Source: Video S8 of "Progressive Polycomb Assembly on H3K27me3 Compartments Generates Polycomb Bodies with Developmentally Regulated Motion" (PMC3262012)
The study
The authors image Polycomb group proteins, which keep developmental genes silent, in nuclei of Drosophila embryos. These proteins gather in nuclear spots called Polycomb (PC) bodies. The authors use fixed and live imaging to study how the bodies form and move.

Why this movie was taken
It follows PC bodies over a short time using a GFP fusion of one such protein, Polyhomeotic (PH-GFP), shown in grey (brighter means more PH-GFP). Living embryos, epidermal cells of the anterior part. Title cards introduce the clips, and a yellow label gives the stage; the caption lists stages 5 (blastoderm cellularisation), 11 (germ band elongation) and 15 (late embryo). Each clip is a single-plane (2D) confocal time-lapse of about 15 s; the methods give one image every 250 ms. Scale bar 2 µm; a clock is printed at lower left. It is not certain from the frames available whether the clock restarts for each stage.

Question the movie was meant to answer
Do the PH-GFP spots change position within nuclei over seconds, and how does this compare between the three embryonic stages?

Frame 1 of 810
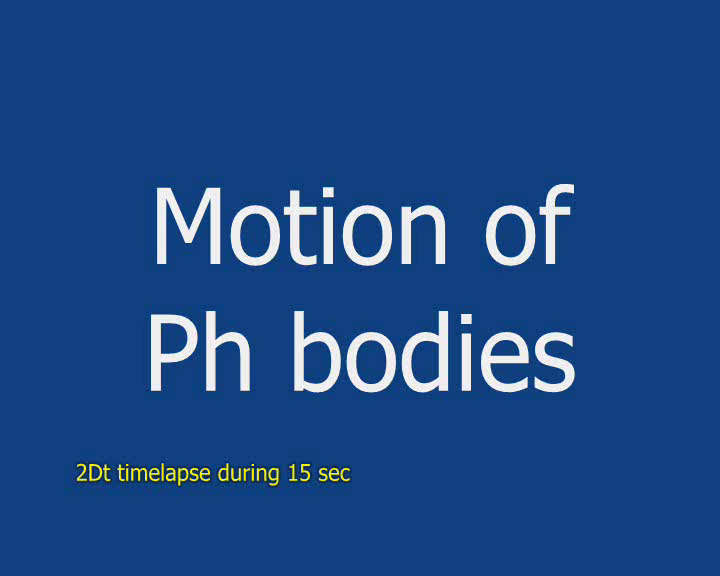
Polyhomeotic (PH) is a core subunit of Polycomb repressive complex 1, which binds Polycomb response elements in the DNA and keeps developmental genes, notably the Hox genes, silent in cells where they should stay off. Work in flies and other animals shows that PH can self-associate through its SAM domain, helping to cluster PRC1 and compact the bound chromatin. A PC body is therefore thought to be largely a patch of Polycomb-bound chromatin, sometimes with several target loci together, surrounded by a dilute nucleoplasmic pool that exchanges with it. Because the body is tied to chromosomes, its movement should report the movement of its chromatin: thermally driven jiggling, constrained by the fibre, neighbouring chromatin and attachments, possibly with ATP-dependent agitation added. That freedom could limit how often distant silenced genes meet.

PH-GFP in living epidermal nuclei will test whether this mobility changes as the embryo goes from blastoderm cells towards differentiation. Over 15 s in a single plane, a body that fades may have moved in depth rather than dissolved, and whole-nucleus drift must be separated from movement within the nucleus.

No nucleus is shown yet; this title card announces only the 15 s recordings, so the bodies' state remains unknown.

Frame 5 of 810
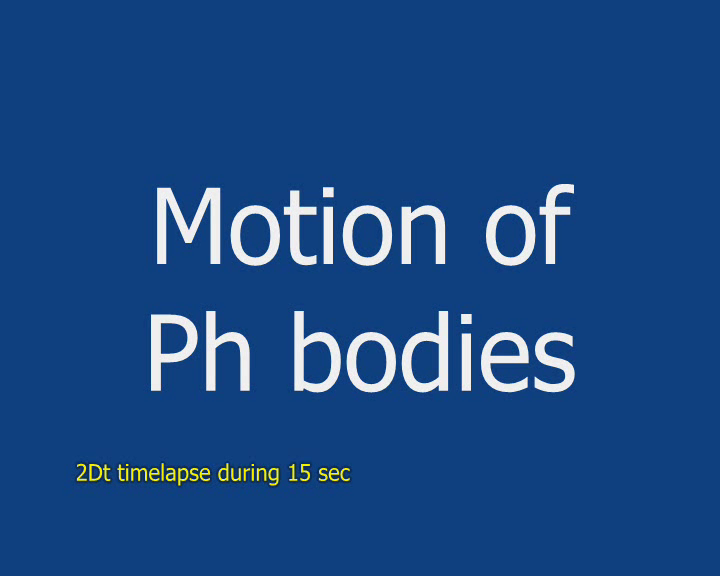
The PC bodies and their nuclei are still out of view: the title card is unchanged, so this interval adds no evidence about how PH-bound chromatin moves, and no biological time has been recorded. The idea that the bodies jiggle within limits set by their chromatin remains a prediction to test once the first embryo appears.

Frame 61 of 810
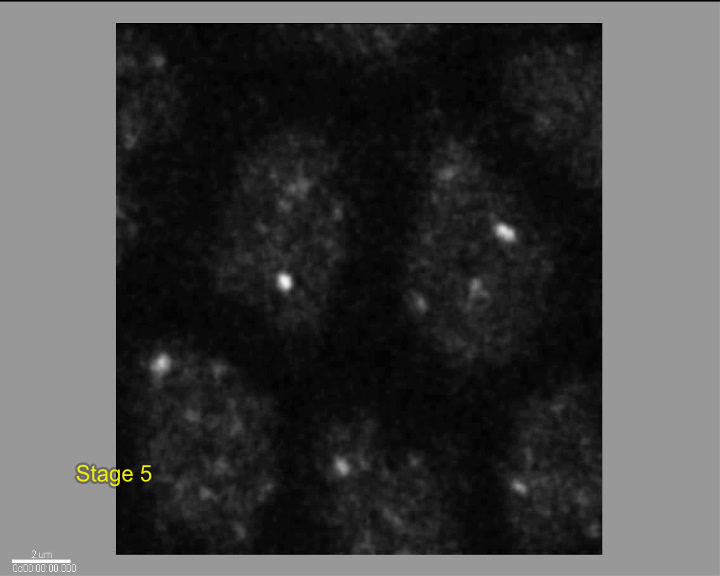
At stage 5, most PH-GFP in this plane is spread as a faint, grainy pool through the nuclei, with only one or a few bright PC bodies in most of the nuclei that show any. The cytoplasm between nuclei is dark, so PH is strongly nuclear. The brightest bodies are roughly half a micrometre across, in nuclei about 4.5 µm wide and 7–8 µm long in section, and weaker foci lie among them. They probably mark chromatin with much more bound PH than its surroundings, though one plane misses bodies above and below.

Stage 5 falls in the long interphase of cycle 14, when other work shows that zygotic transcription rises broadly and Polycomb-marked domains strengthen after the rapid early divisions. PH may therefore still be accumulating on its targets, which would fit the large diffuse pool. Some bodies sit near the nuclear edge and others deeper, so a shared tether at the envelope is not evident. The clock reads zero, so mobility is still untested.

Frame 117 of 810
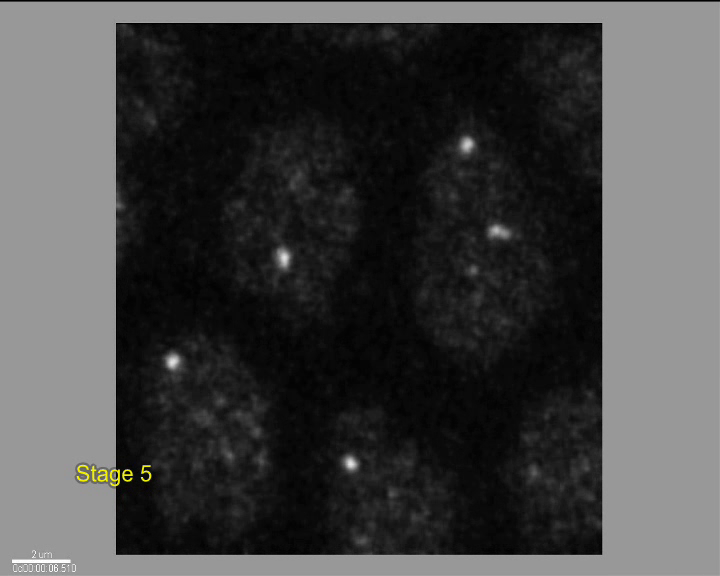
PC bodies in the cycle 14 nuclei are mobile within seconds, as expected if PH-bound chromatin jiggles on a tether, but part of what they do is ride on drifting nuclei. By 6.5 s, the body in the left central nucleus has shifted about 0.85 µm, some 0.6 µm of it between roughly 0.7 and 2.2 s. Its nucleus slides the same way, by about 0.3 µm in the first 2 s and nearly 0.5 µm by 6.5 s, so only about half of the shift is movement within the nucleus. Clearer evidence of independent motion comes from its neighbour: there the main body wanders 0.3–0.4 µm and, by about 4 s, has gone against the slight drift of its own nucleus before swinging back. This main body also alternates between round and elongated, perhaps because it contains two linked foci or is turning.

A focus at one end of the same nucleus appears first as a haze and turns into a compact bright body in under a second, while other foci fade, and one dims and returns. These bodies probably move through the focal plane; assembly or dissolution that fast seems less likely. No fusion is evident.

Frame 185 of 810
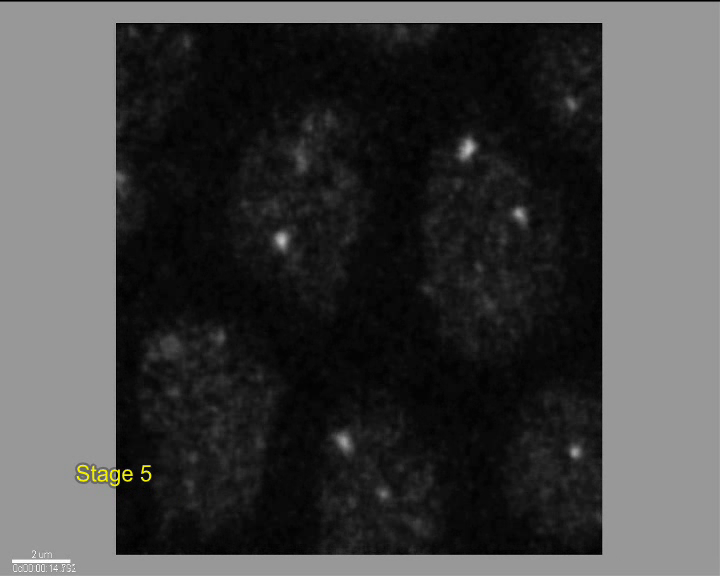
PC bodies keep wandering through the rest of the stage 5 recording, to 14.8 s, and part of that motion belongs to the PH-bound chromatin itself. In the right central nucleus, the main body moves about 1 µm relative to the body at the nuclear end, a change that simple translation of the nucleus cannot produce. The line joining the two bodies swings by about 18° while the long axis of the nucleus turns only a few degrees, so in-plane rotation explains little of it, although tilt could contribute. By contrast, the main bodies of the left central and lower nuclei shift about 0.65–0.7 µm in the same direction, and the left central nucleus itself moves about 0.5 µm that way, so drift shared across the tissue accounts for much of that.

The lower-left body rides along with its drifting nucleus and broadens into a haze over roughly 5 s, while the end body in the right central nucleus dims and then returns; both fit movement in depth better than PRC1 disassembly. A second focus in the lower nucleus, visible from about 9 s, alternates between streak and compact spot, probably from flexing of its chromatin or movement during scanning. Its distance from the main body fluctuates between about 1.5 and 2.2 µm, so the two move independently but no lasting contact forms.

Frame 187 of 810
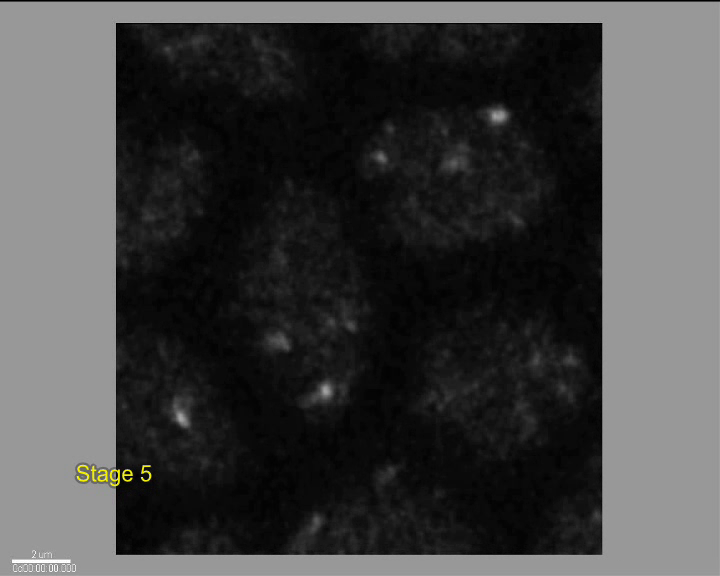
The jump between these frames is not movement of PC bodies: the clock returns to zero and every nucleus is replaced, so a second stage 5 recording begins, of other nuclei from the same or another embryo. Positions cannot be followed across this cut.

The new nuclei repeat the earlier organisation, which suggests that it is typical of cycle 14 rather than peculiar to one field. Most PH-GFP is again a grainy nuclear pool, with few bright bodies, and the right-hand nucleus has no distinct body in this plane. The upper right nucleus carries a bright body at its edge and two weaker foci deeper inside. The central nucleus has two bodies about 2.2 µm apart, probably separate Polycomb-bound chromatin regions. Because they share a nucleus, changes in their spacing will help separate chromatin motion from nuclear drift. The elongated lower-left body could be paired foci or stretched chromatin; a single time point cannot tell.

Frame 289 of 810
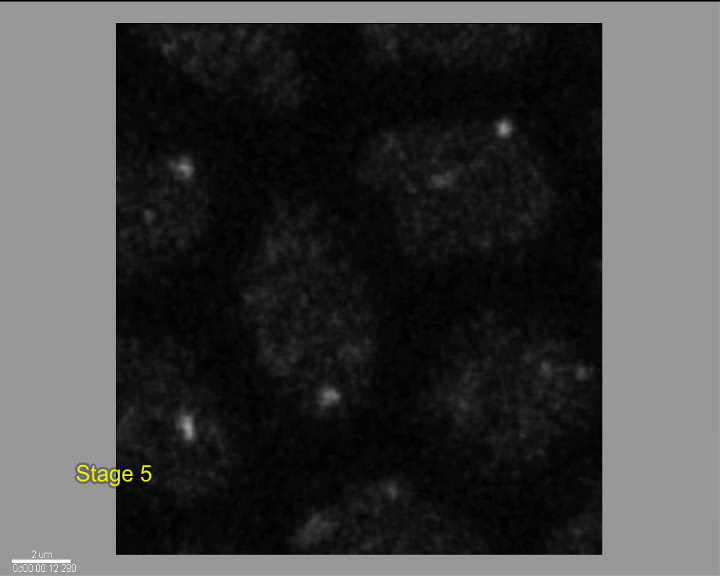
PC bodies in this second cycle 14 field also move relative to one another within a nucleus. The two bodies in the central nucleus go from about 2.2 µm apart to roughly 1.6 µm by 4 s, then back to about 1.9 µm at 6 s. The brighter one swings about 0.6 µm in the first 2 s, while its nucleus moves less than 0.1 µm, and later wanders back, as expected for chromatin jiggling on a tether; nuclear tilt could still contribute. The other fades after about 8 s without visibly meeting it.

The upper right body strays up to about 0.7 µm near 5.5 s and ends 0.55 µm from its start, yet stays at the nuclear edge. Its nucleus drifts almost 0.4 µm the same way, so its own excursion is modest, and the nearby envelope or chromatin may limit it. The lower-left body repeatedly lengthens and compacts, which favours linked foci or a flexing or turning chromatin domain.

In the left nucleus a body brightens fitfully from 8 s and is steady by about 11.5 s; one in the bottom nucleus emerges by 5.5 s, peaks near 8 s and dims by 12 s. Passage through the focal plane explains both more readily than rapid PRC1 assembly and loss.

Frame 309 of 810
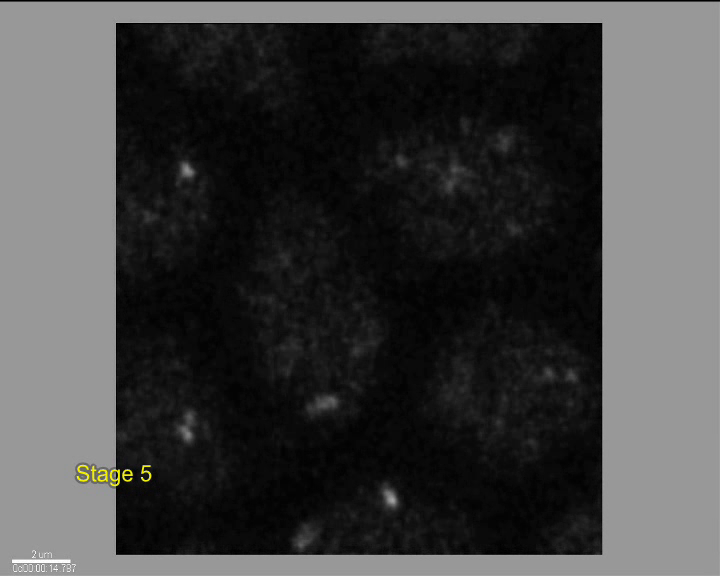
PC bodies in these cycle 14 nuclei keep fluctuating locally to the end of the recording at 14.8 s, with the bright ones in the left, lower-left and central nuclei moving only about 0.1–0.4 µm, as expected for chromatin on a tether. The lower-left body now resolves into two foci roughly 0.5–0.65 µm apart in the last half second, supporting the idea of linked Polycomb-bound regions rather than one rigid particle. These could be neighbouring loci, or homologous copies, since other work shows homologue pairing building up from cycle 14 (PMC8294847). They could also be parts of a single body: super-resolution imaging finds that large PH foci consist of small substructures that move and reshape constantly, most of all in early embryos (PMC13338358). PH-GFP cannot distinguish these.

The central body stays compact until about 13.3 s, then broadens and dims along the nuclear end, probably by flexing, turning or leaving focus. The upper right body turns to haze between 14.3 and 14.8 s, while the bottom nucleus's body returns by 12.8 s after its earlier dimming. Such quick, reversible changes again favour movement in depth over PRC1 turnover. No lasting fusion is seen.

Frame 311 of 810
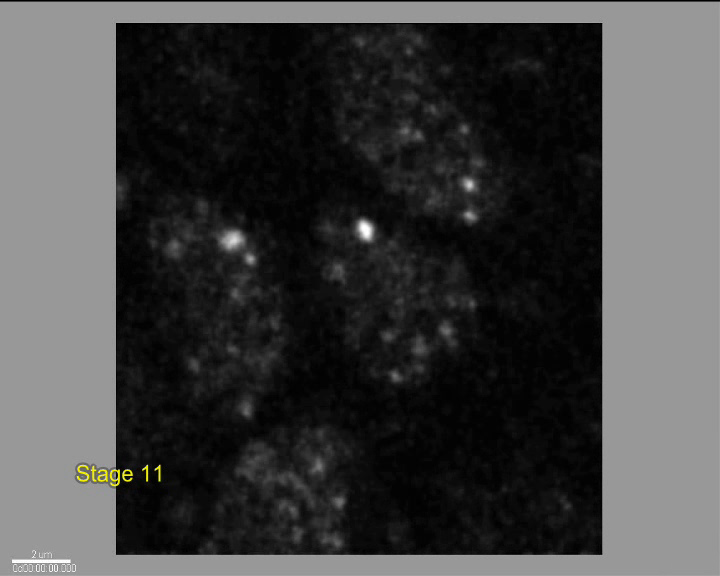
The jump to stage 11 is a change of embryo age, not movement: the clock returns to zero and the nuclei are new. PH-bound chromatin now appears more sharply partitioned. The left and central nuclei each carry a dominant PC body near the nuclear edge plus several weaker foci, and the upper right nucleus has two compact bodies about 1 µm apart. A grainy nucleoplasmic pool persists, and the lower nucleus has only weak foci in this plane.

By stage 11, a few hours after cellularisation, other work shows that many early regulators of Hox genes have decayed and Polycomb maintains silencing. More PRC1 may therefore have accumulated on its targets, while homologue pairing or clustering of loci could enlarge some bodies. Different display settings or focal depth could contribute, so absolute PH levels cannot be compared.

The left nucleus's main body and smaller neighbour, about 0.9 µm apart, offer an internal reference. Mobility at this stage is still untested.

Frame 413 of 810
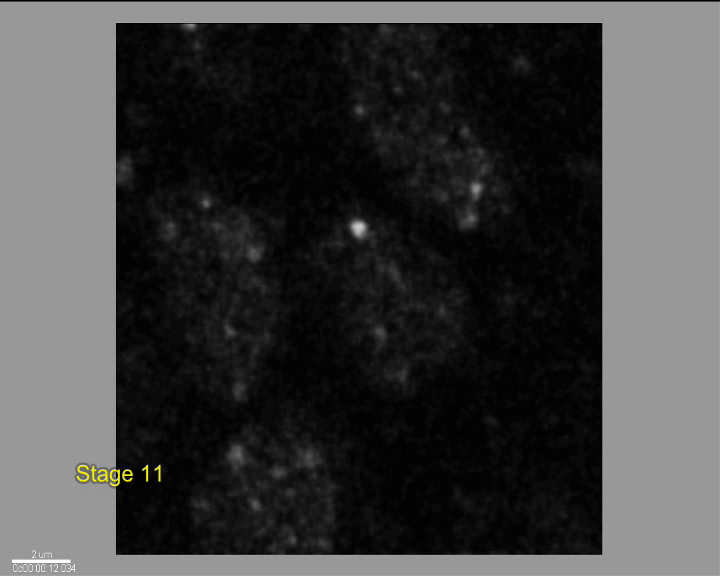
At stage 11, PC bodies still move, but the best-tracked one appears tightly confined. The central nucleus's bright body stays within about 0.4 µm over 12 s, alternating between round and slightly elongated, while remaining at the nuclear edge. Between images a quarter of a second apart it jitters by about 0.08 µm, against a typical 0.12 µm at stage 5; slow nuclear drift hardly affects that measure. Probably its PH-bound chromatin is held by a short tether, compaction or peripheral attachment. Its range is also smaller than the 0.8–1 µm excursions at stage 5, although a few bodies then wandered only about 0.5 µm over a similar time, so one body cannot establish a stage difference.

The left nucleus's main body becomes hazy by 4 s, partly returns around 8–10 s, then is lost by 12 s, while its small neighbour shifts only about 0.2 µm. A body in the lower nucleus sharpens around 8 s and dims by 12 s. Depth movement, including nuclear tilt, fits better than PRC1 turnover. The upper right pair keeps its roughly 1 µm spacing, give or take 0.2 µm, despite flickering, without fusing. General dimming of the nucleoplasm probably reflects bleaching or focal drift, not PH loss.

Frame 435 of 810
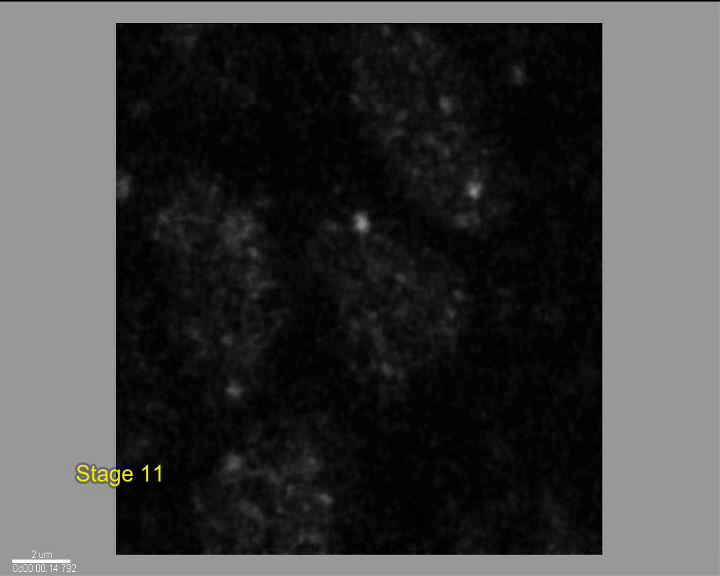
The PH-bound chromatin in these stage 11 nuclei stays locally confined through 14.8 s. The central nucleus's main body ends only about 0.15–0.25 µm from its position at 12 s, still at the nuclear edge. The brighter body of the upper right pair shifts by about 0.1 µm, and its hazier partner, now faint and intermittent, lies 1.1–1.4 µm away. Two nuclei now hold well-confined bodies, which modestly strengthens the case for tighter constraint than in the most mobile stage 5 bodies, though the sample is still small.

The weaker foci come and go. One deep in the central nucleus fades by about 14.3 s, another near its far end brightens around 14 s and then blurs, and the left nucleus's small neighbour, still clear at 12.5 s, is lost in the next quarter second. Smaller Polycomb-bound regions probably slip out of the thin optical section more easily, although in this dim signal noise may contribute. The left nucleus's main body does not return, so its fate in depth is unknown. No bodies merge.

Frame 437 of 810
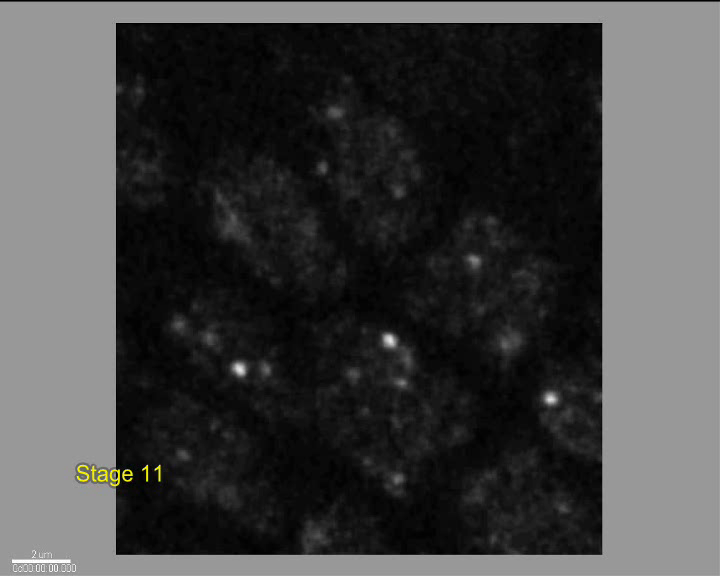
The PC bodies have not moved here: the clock returns to zero and the nuclei are new, so a second stage 11 recording begins. The same organisation recurs, which suggests that it is common at this age. The left and central nuclei each carry one dominant body with several weaker foci, about four in this single plane, more than most stage 5 nuclei showed. PH has probably become concentrated on more target regions, with the dominant body holding more Polycomb-bound chromatin or a cluster of loci, although focal depth and display settings could contribute.

Several bright bodies again lie near the nuclear edge, but weaker foci sit deeper, so peripheral attachment is not general. The upper left nucleus has only a diffuse patch in this plane.

The left nucleus's bright body has a neighbour about 0.9 µm away, and the central nucleus's has two foci within about 1.7 µm. These spacings will test whether stage 11 chromatin is as confined as the first field suggested.

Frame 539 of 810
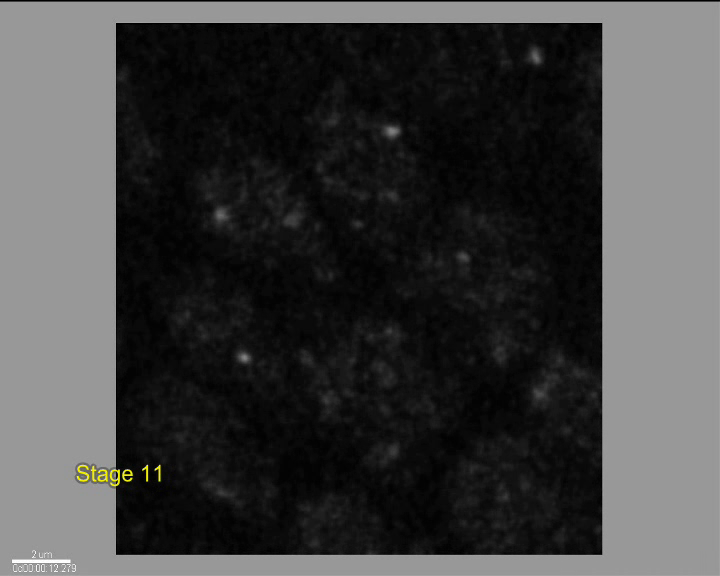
PC bodies in these stage 11 nuclei remain confined over 12.3 s, which strengthens the case that their chromatin is more constrained than the most mobile stage 5 examples. The left and far right nuclei's main bodies, and the central one until it sinks into the pool after about 11.5 s, shift only about 0.3–0.4 µm. The central and upper left nuclei themselves slide about 0.45 µm in roughly that direction, so drift accounts for much of these shifts. In the right nucleus two bodies keep their roughly 3 µm spacing through 8 s. Compaction, denser PRC1 binding or chromosome attachments might shorten the tethers, but PH-GFP cannot distinguish these.

In the upper left nucleus the diffuse patch tightens into one compact focus by about 8–9 s, and a second sharpens separately on the far side from about 6–7 s; thereafter they stay roughly 2.3–2.5 µm apart. The central body dims sharply between 2 and 4 s, another sharpens at the upper nucleus's edge by about 7.5 s, and a bright body appears near 10 s beyond the upper nucleus, where almost no nuclear pool is in the plane. Focal drift or nuclear tilt explains such opposite changes better than PRC1 loss and assembly, with bleaching probably adding to the overall dimming. No fusion is visible.

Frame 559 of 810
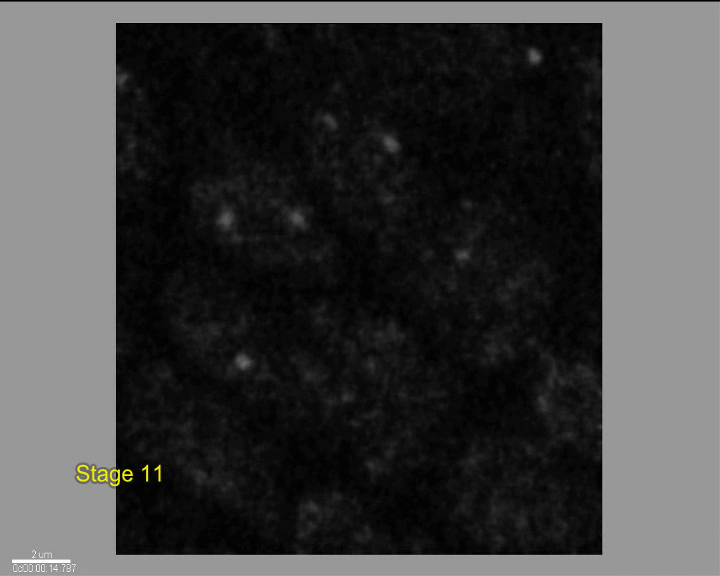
PC bodies in these stage 11 nuclei stay locally confined to the end of the recording at 14.8 s, moving by small steps rather than roaming. The two foci in the upper left nucleus keep their spacing of about 2.4–2.5 µm, and the left nucleus's main body shifts only about 0.15 µm. The body at the upper nucleus's edge moves more, about 0.45 µm inward, with roughly 0.3 µm of that between 13.5 and 14.0 s. Bodies in neighbouring nuclei hardly move then, so drift of the whole field cannot explain it. Its chromatin may have flexed, or its own nucleus shifted or tilted; its intermittent second focus is too unreliable a reference to decide.

One focus of the upper left pair sharpens from haze by about 13 s, while the right nucleus's body fades and returns, again favouring movement in depth over PRC1 assembly. The bodies do not merge, and stage 11 confinement still allows sub-half-micrometre jiggling.

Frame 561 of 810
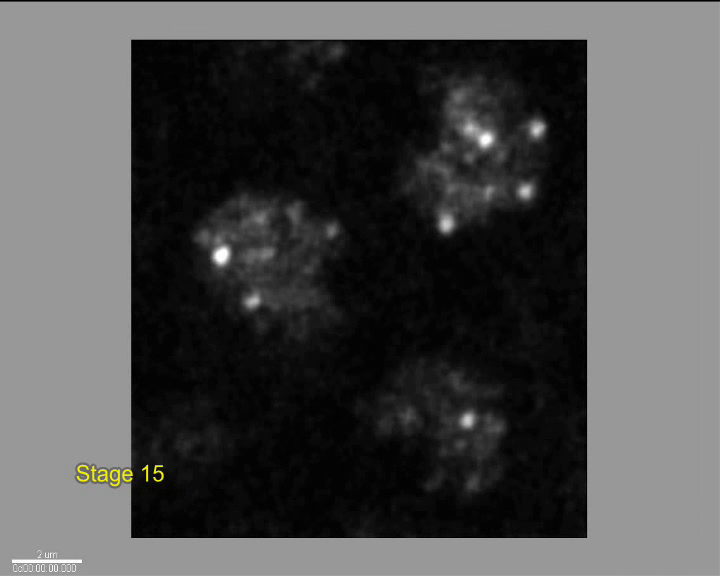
The PC bodies have not moved here: the clock returns to zero, and the recording passes to new nuclei in a stage 15 embryo. PH-bound chromatin now stands out most clearly as discrete compartments. The upper right nucleus holds four compact bodies in one plane, one with a weaker focus about 0.6 µm away, and the left nucleus has two clear bodies plus a fainter one. The lower nucleus shows only one, so number still varies with cell or focal depth.

At this age, other work shows that most epidermal cells have left the cell cycle and are differentiating. Without further mitoses, PRC1 could build up on stable, compacted targets, although display settings prevent comparison of absolute PH levels.

Most bodies lie near the nuclear edge, but the upper right pair sits deeper, so peripheral attachment is again not universal. The left nucleus's two bodies, about 1.6 µm apart, and the upper right set give internal references for testing whether confinement tightens further.

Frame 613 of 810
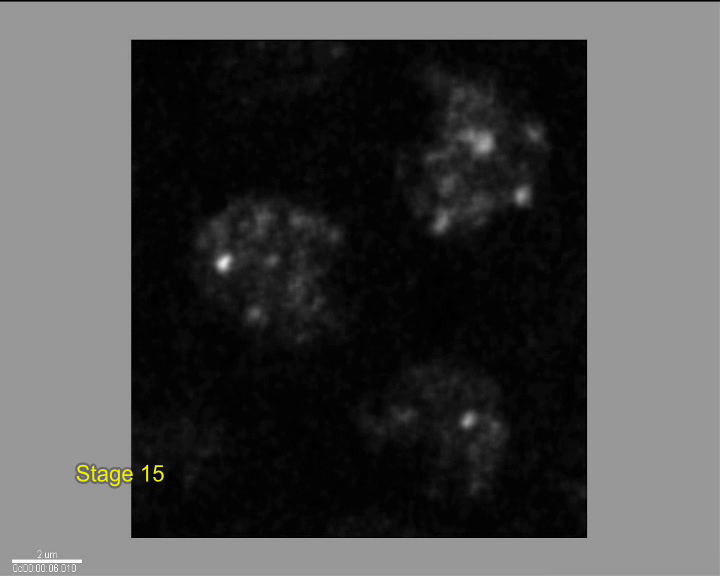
Stage 15 PC bodies are held in place most tightly so far, so differentiating nuclei seem to restrict their PH-bound chromatin strongly. Over 6 s, the lower nucleus's body hardly moves. Three upper right bodies shift only about 0.15 µm, in the same direction and with their spacings nearly unchanged, so much of that residual movement is probably drift of the nucleus. The left nucleus's main body slides about 0.2 µm and its partner nearly 0.4 µm the same way, widening their gap from about 1.6 to 1.7 µm, so little relative motion remains. Compacted chromatin or more stable attachments could shorten the tethers, but PH-GFP cannot show which.

The left partner fades around 4 s and partly returns by 5 s, which fits movement in depth better than PRC1 turnover. The upper right deep pair blurs by 6 s, so its weaker focus is no longer clearly resolved; this is not evidence of fusion. General dimming probably includes bleaching.

